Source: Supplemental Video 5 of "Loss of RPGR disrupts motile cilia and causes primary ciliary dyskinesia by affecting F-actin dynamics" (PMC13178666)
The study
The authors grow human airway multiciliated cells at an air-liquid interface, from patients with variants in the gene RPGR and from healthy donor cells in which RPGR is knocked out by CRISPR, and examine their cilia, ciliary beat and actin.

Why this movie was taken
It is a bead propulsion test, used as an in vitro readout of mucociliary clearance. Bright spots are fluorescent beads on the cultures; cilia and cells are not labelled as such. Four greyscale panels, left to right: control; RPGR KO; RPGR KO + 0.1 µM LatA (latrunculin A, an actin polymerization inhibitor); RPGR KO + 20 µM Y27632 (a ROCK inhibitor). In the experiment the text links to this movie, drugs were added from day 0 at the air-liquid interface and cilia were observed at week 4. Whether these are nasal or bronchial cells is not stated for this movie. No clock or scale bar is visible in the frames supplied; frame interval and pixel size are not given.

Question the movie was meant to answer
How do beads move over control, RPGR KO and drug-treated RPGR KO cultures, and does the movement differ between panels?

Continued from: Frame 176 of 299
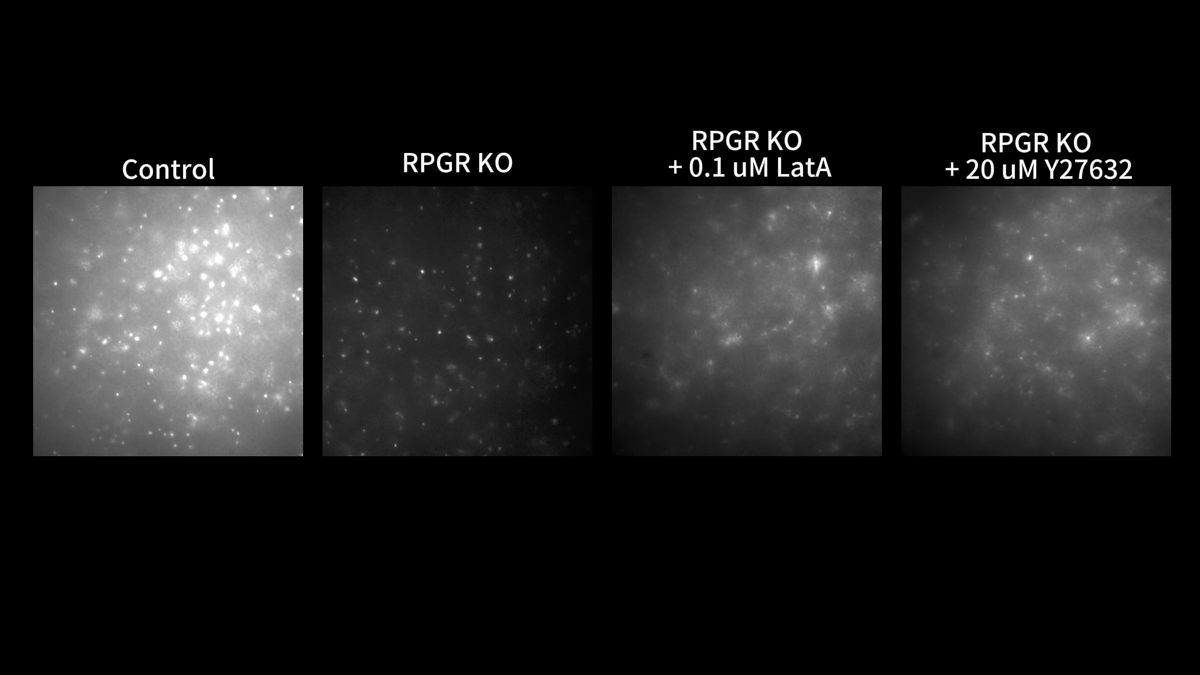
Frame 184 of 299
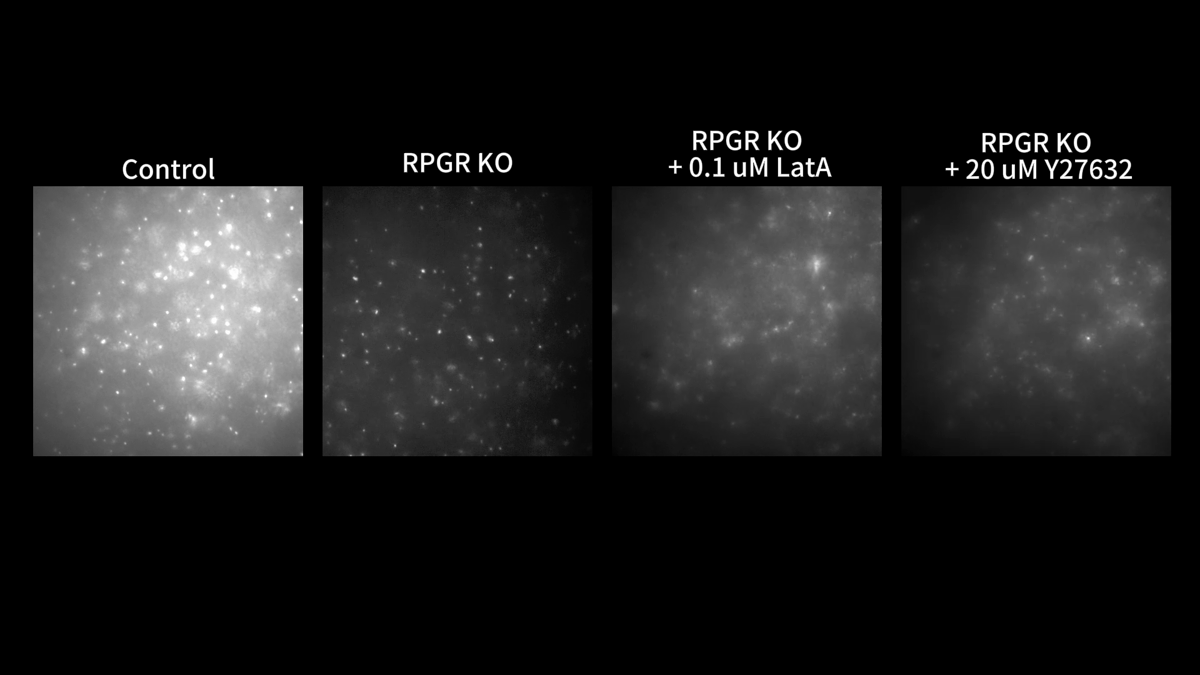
The control epithelium again moves beads along its stream, by nearly one bead width over these few images and mostly with a shared heading, while many outer beads keep their places. That fits cilia-driven flow concentrated in one region of the field. Passive drift is less likely, because beads on both sides of the stream lag behind those within it.

The Y27632-treated culture shifts by too little to be measured bead by bead. The elongated bead or bead pair, the short chain and the main clusters keep nearly the same spacing, and the late dimming affects the whole panel, so it is not bead loss. One faint spot appears between existing beads and then stays put, probably by coming into focus. The interval is too short to rule slow transport in or out.

The RPGR KO culture keeps its whole pattern. With LatA, the large cluster stays anchored while spots in the patches beside it fade or strengthen, and the mean bead shift keeps its earlier direction. Local agitation therefore accompanies a slow drift.

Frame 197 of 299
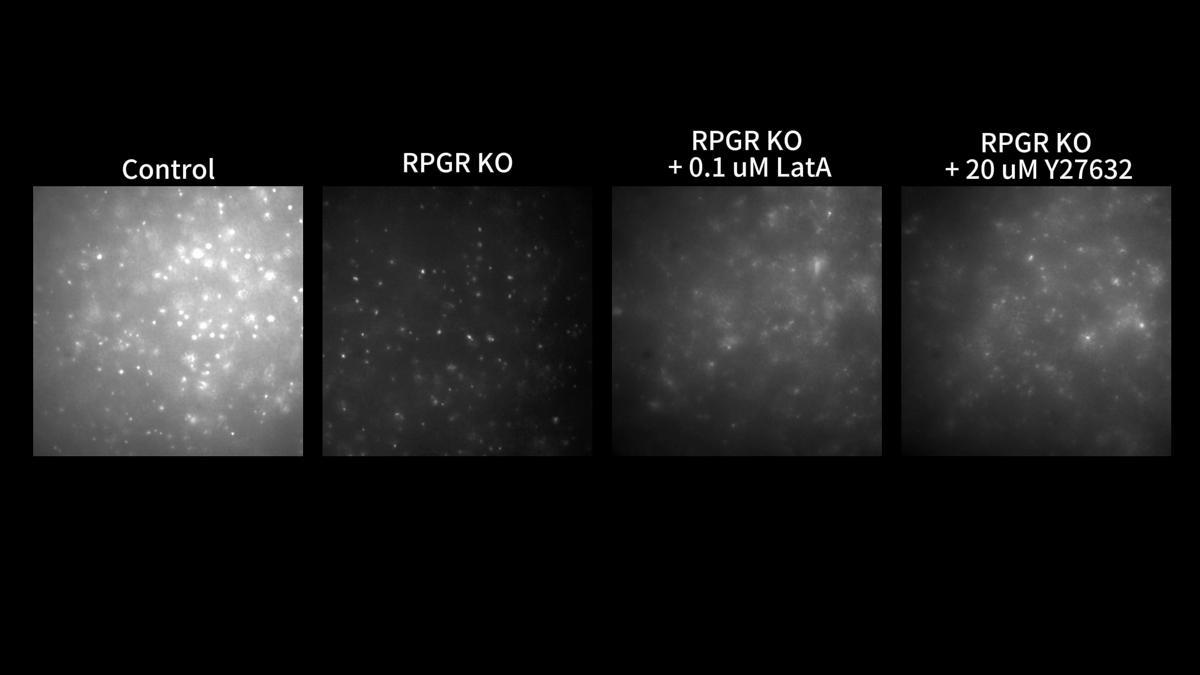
The Y27632-treated culture lets some beads creep while others stay anchored. The elongated pair, short chain and brightest bead nearly keep their spacing, but the mean shift of the tracked beads has one direction and the untreated KO shows none. Most of the late brightening affects the whole panel, yet one bead at the edge of a hazy patch gains more than its neighbours without moving, so it has probably risen or tilted into better focus.

With LatA, the large cluster stays anchored but loses its sharp core, and the row of spots below it weakens. Focus or height change fits that better than removal, while elsewhere a minority of beads drift slowly with a shared heading.

The control epithelium carries beads in its stream by more than one bead width, nearly all with the same heading, and regroups some outer singles too. Cilia-driven flow remains the likely cause. The RPGR KO culture keeps its bead pattern as its panel dims, so net transport is still undetectable there.

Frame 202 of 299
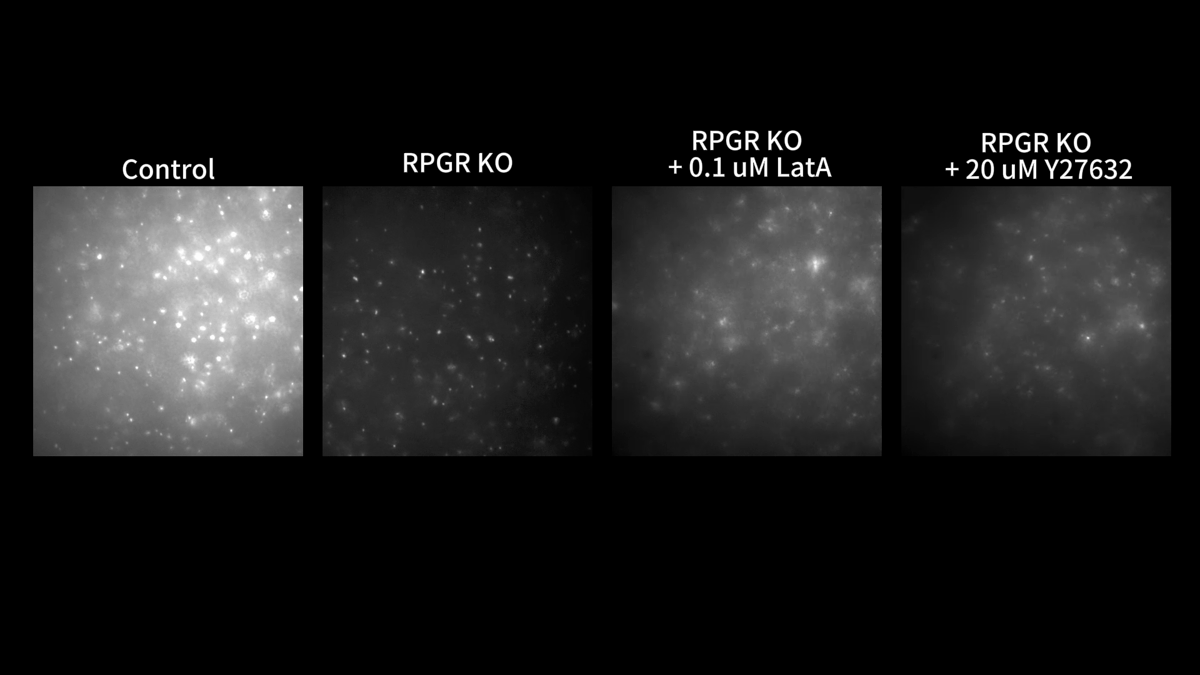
The LatA-treated culture keeps its large cluster anchored while parts of the layer around it change height or rock. The cluster stays blurred at first, then regains its bright core in the same place, and a patch across the field sharpens with it. This return supports my earlier preference for height or focus change over bead removal. Beating beneath mucus could lift the layer, but focus drift could produce the same change over so few images. About a fifth of the tracked beads shift by more than half a bead width, against none in the KO.

The Y27632-treated culture holds its bead arrangement, as slow creep would be too small to see here. Its late dimming affects the whole panel, while a faint patch resolves into a short streak and a few neighbours sharpen, consistent with slight tilting or height change.

The control epithelium moves nearly a third of its tracked beads by more than half a bead width, so its cilia-driven transport remains visible even at this timescale. The RPGR KO culture keeps its beads in place.

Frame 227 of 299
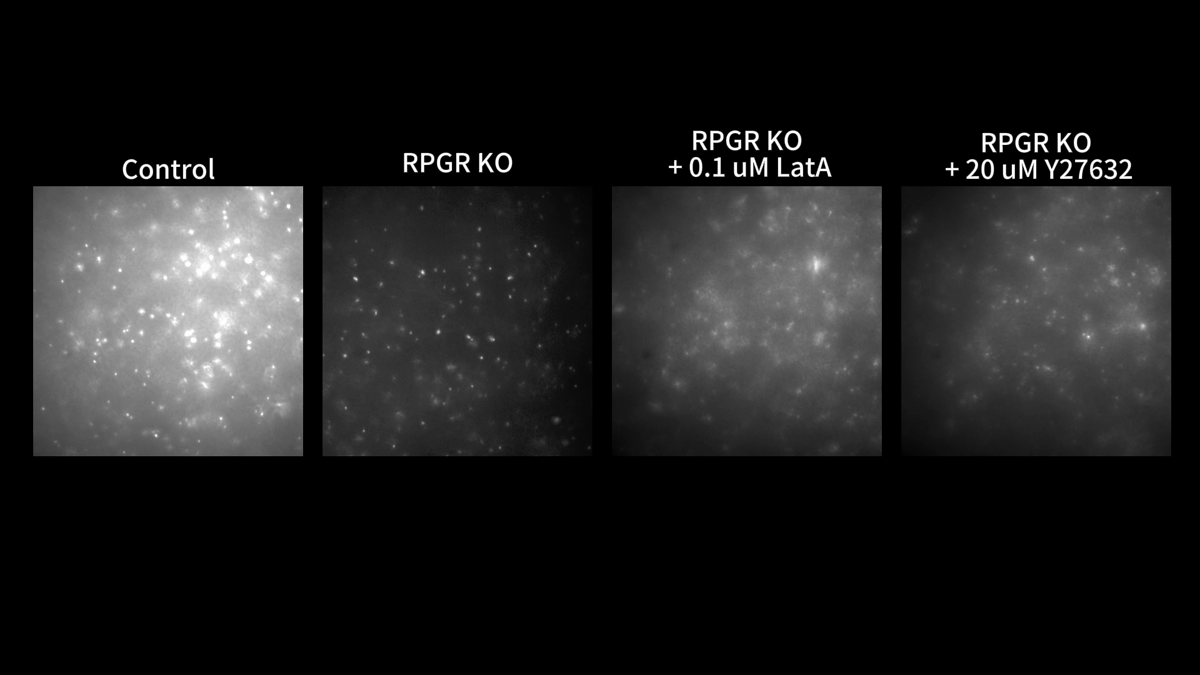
The control epithelium sustains its stream: beads in it travel more than two bead widths, all with the same heading, while those in the lower region advance much less. Regrouping in the dense region is beads passing through it, consistent with cilia-driven flow.

The Y27632-treated culture creeps slowly around anchored landmarks. The brightest bead and the larger clusters stay, but over a quarter of the tracked beads advance by more than half a bead width, mostly in one direction. A compact group of spots emerges above an existing cluster midway through and persists, and two faint spots below the elongated pair fade early; beads rising or sinking through focus probably explain these. My earlier picture of a layer that only tilts slightly was too rigid.

With LatA, the large cluster dims, partly recovers and stays in place, while a sharp patch across the field dissolves into haze. Over a third of the beads also drift, and patches flicker about every six distinct images, so rocking and slow transport occur together. The RPGR KO culture retains its widely spaced pattern.

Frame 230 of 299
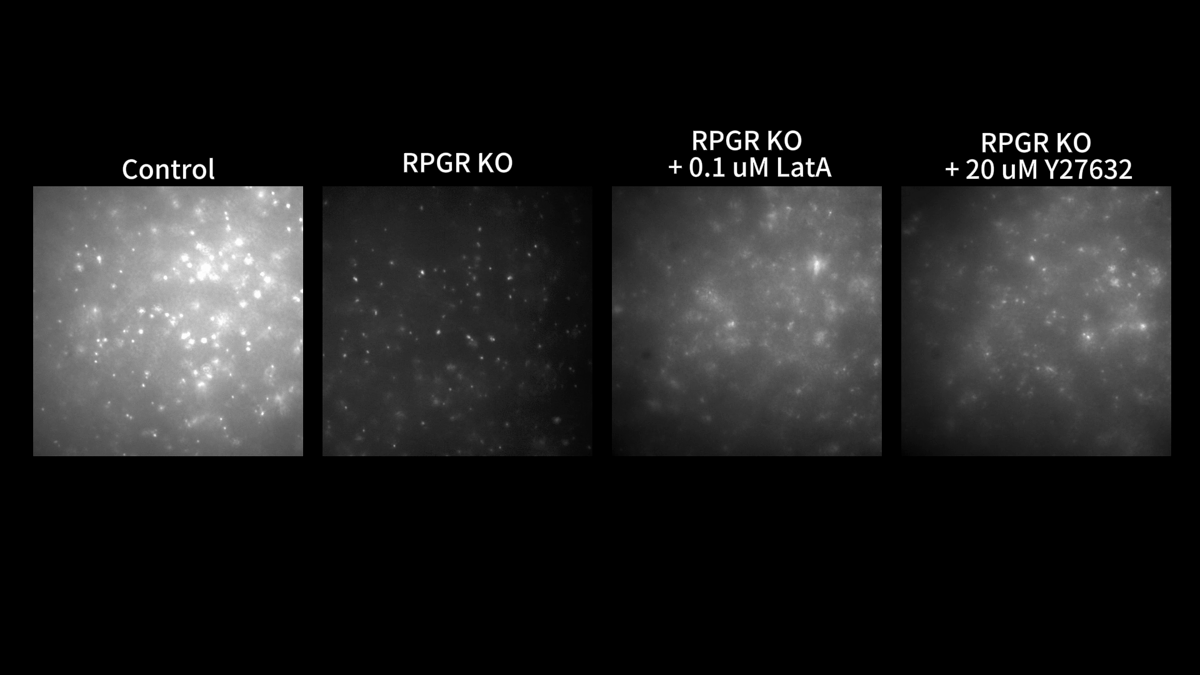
Over this short interval only the control epithelium moves beads measurably. About a fifth of its tracked beads shift by more than half a bead width, while most identifiable beads keep their places, so transport is barely visible at this timescale.

The Y27632-treated culture carries no bead far enough to detect. The elongated pair, short chain, paired bright spots and brightest bead keep their spacing while the panel brightens slightly. The compact group noted last time also persists, so it was not a passing flicker. A short streak below becomes more distinct and a nearby patch changes texture in place, probably through slight tilting or height change, which cannot show whether cilia beat beneath.

With LatA, a spot in the hazy region softens and then recovers at almost the same place, and the anchored cluster loses some of its elongation. Reversible bobbing or refocusing fits better than bead exchange.

The RPGR KO culture retains its pattern. The interval is too short to rank the three KO cultures.

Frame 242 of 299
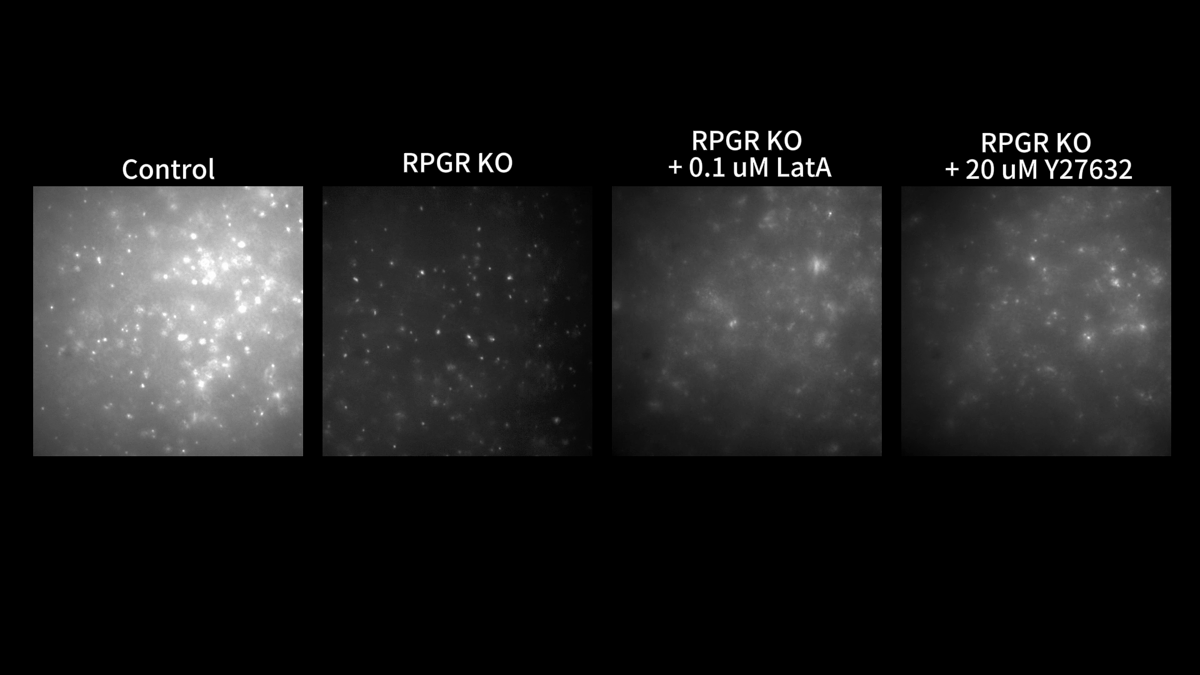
The LatA-treated culture rocks its surface layer locally and also lets it creep. The large cluster and the far-edge bead hold their positions, while a patch to one side of the cluster switches between an upright and a sideways-streaked shape and later returns toward the streaked one. Below a bright bead pair, a hazy patch gathers into a compact spot and then dissolves, yet the pair stays sharp. Neighbouring parts changing differently weakens uniform focus drift as the sole explanation, so rocking over beating cilia is plausible. About a fifth of the beads also shift by more than half a bead width, with a shared heading.

The Y27632-treated culture retains its main beads over this interval; one small group changes shape in place and a short streak softens, and only a slight common shift can be measured. The overall dimming affects the whole panel.

The control epithelium carries beads in its stream by about one bead width, nearly all the same way, while lower beads lag. The RPGR KO culture holds its pattern, with no net transport visible.

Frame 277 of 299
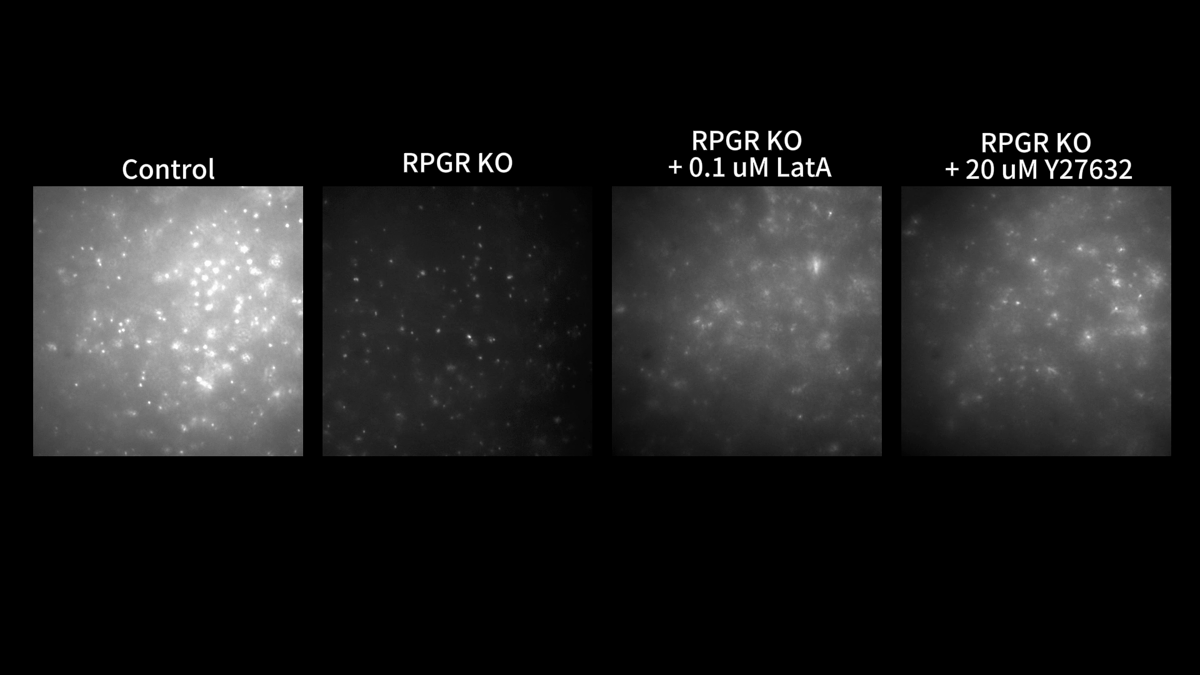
The LatA-treated culture slowly carries part of its surface layer while the rest stays anchored. The bright bead pair that earlier stayed sharp dims, blurs and creeps in the same direction as other beads of that region, and several small spots emerge behind it. More than half of the tracked beads move by over half a bead width, while the large cluster and far-edge bead keep their places, so whole-field drift cannot explain this. Flow or shear driven by beating cilia is plausible, and patches flicker about every six distinct images. My idea of purely back-and-forth flexing was too narrow.

The control epithelium carries stream beads about three bead widths, all with the same heading, and its upper cluster opens into distinct spots. In the slow lower group, an elongated aggregate repeatedly lengthens and shortens in one place, so it is held and rocked.

With Y27632, the brightest beads hold while about a third of the others creep, mostly in one direction. The RPGR KO culture keeps its pattern as the panel dims, so net transport remains undetectable.

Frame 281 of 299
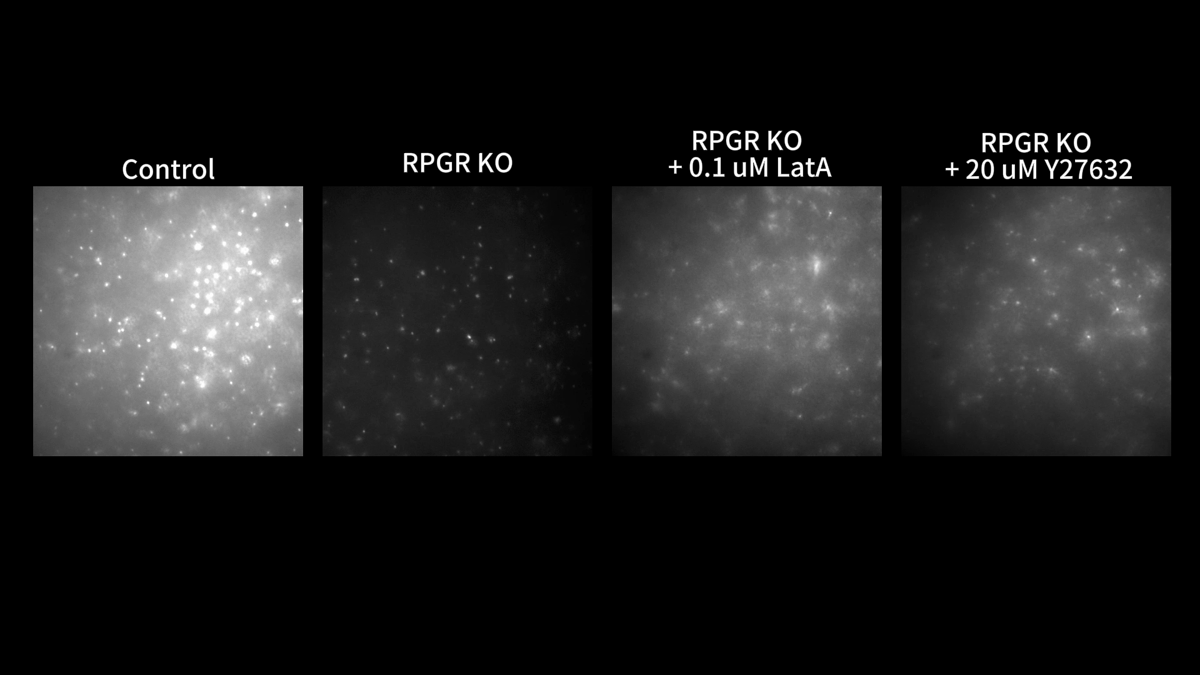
The control epithelium rocks a held aggregate while beads elsewhere are carried. The compact elongated aggregate in its slow lower group holds briefly, then shortens to a blurred spot without leaving its place, as a tethered cluster would if it tilted or bobbed above beating cilia. Nearly a third of the tracked beads shift by more than half a bead width even over these few frames, yet the short chain and several outer singles stay in place, so focus drift across the whole field is unlikely to be the only cause. The aggregate may still be held together by sticky mucus, since its shape change shows neither break-up nor release.

The Y27632-treated culture shows no measurable transport over so few images: its main beads hold their spacing as the panel dims, and one short streak only changes shape in place. With LatA, the large cluster stays anchored while nearby patches change texture. The RPGR KO pattern is unchanged. The interval is too short to judge slow drift under either inhibitor.

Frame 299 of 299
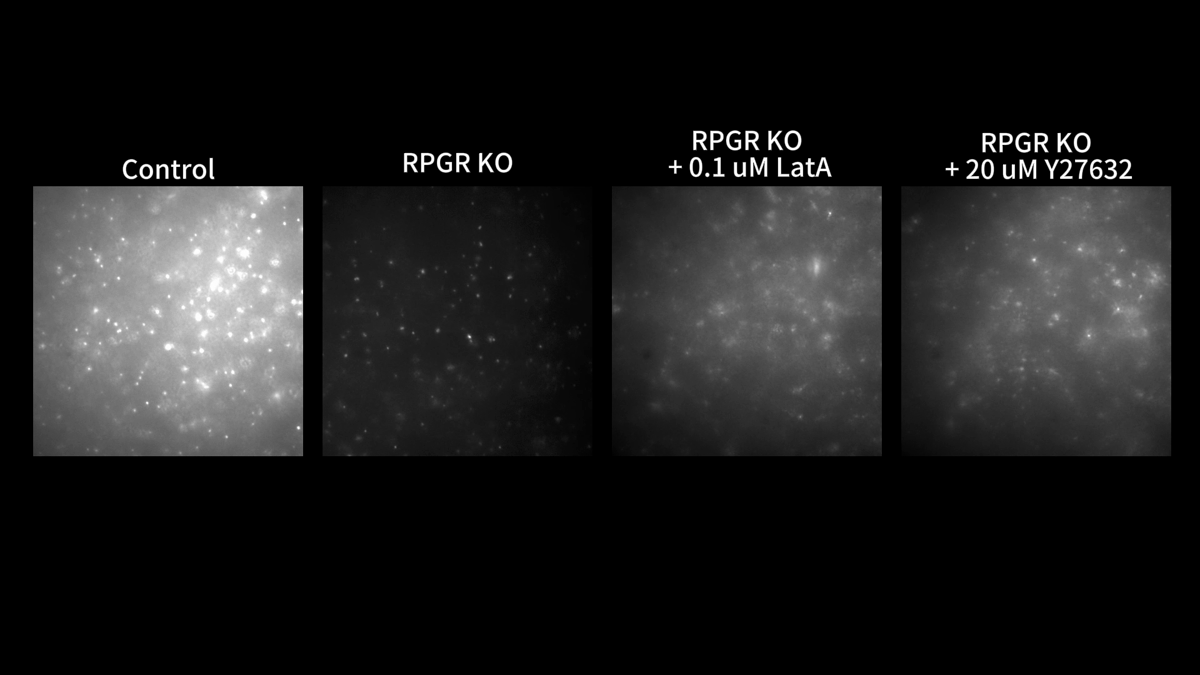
The control epithelium carries and rocks beads at the same time. Stream beads advance more than one bead width, nearly all with the same heading, while the elongated aggregate in the slow lower group shortens and lengthens in place about once every seven distinct images. I was wrong to call it short-lived: it stays held and is rocked, most simply by cilia beating beneath it.

The LatA-treated culture also rocks parts of its layer. A patch beside the anchored cluster sharpens, dissolves and returns at nearly the same place more than once, and another switches between paired spots and a streak, then back. The far-edge bead stays sharp, so whole-field refocusing is unlikely. A fifth of the beads also creep forward.

With Y27632, the brightest beads hold and only about one in eight shifts by more than half a bead width. The RPGR KO culture stays still.

Overall, directed bead transport is fast in control, undetectable in RPGR KO, and slow but ordered under both inhibitors. Partial recovery of ciliary pumping is therefore likely, though the cilia themselves are not seen.

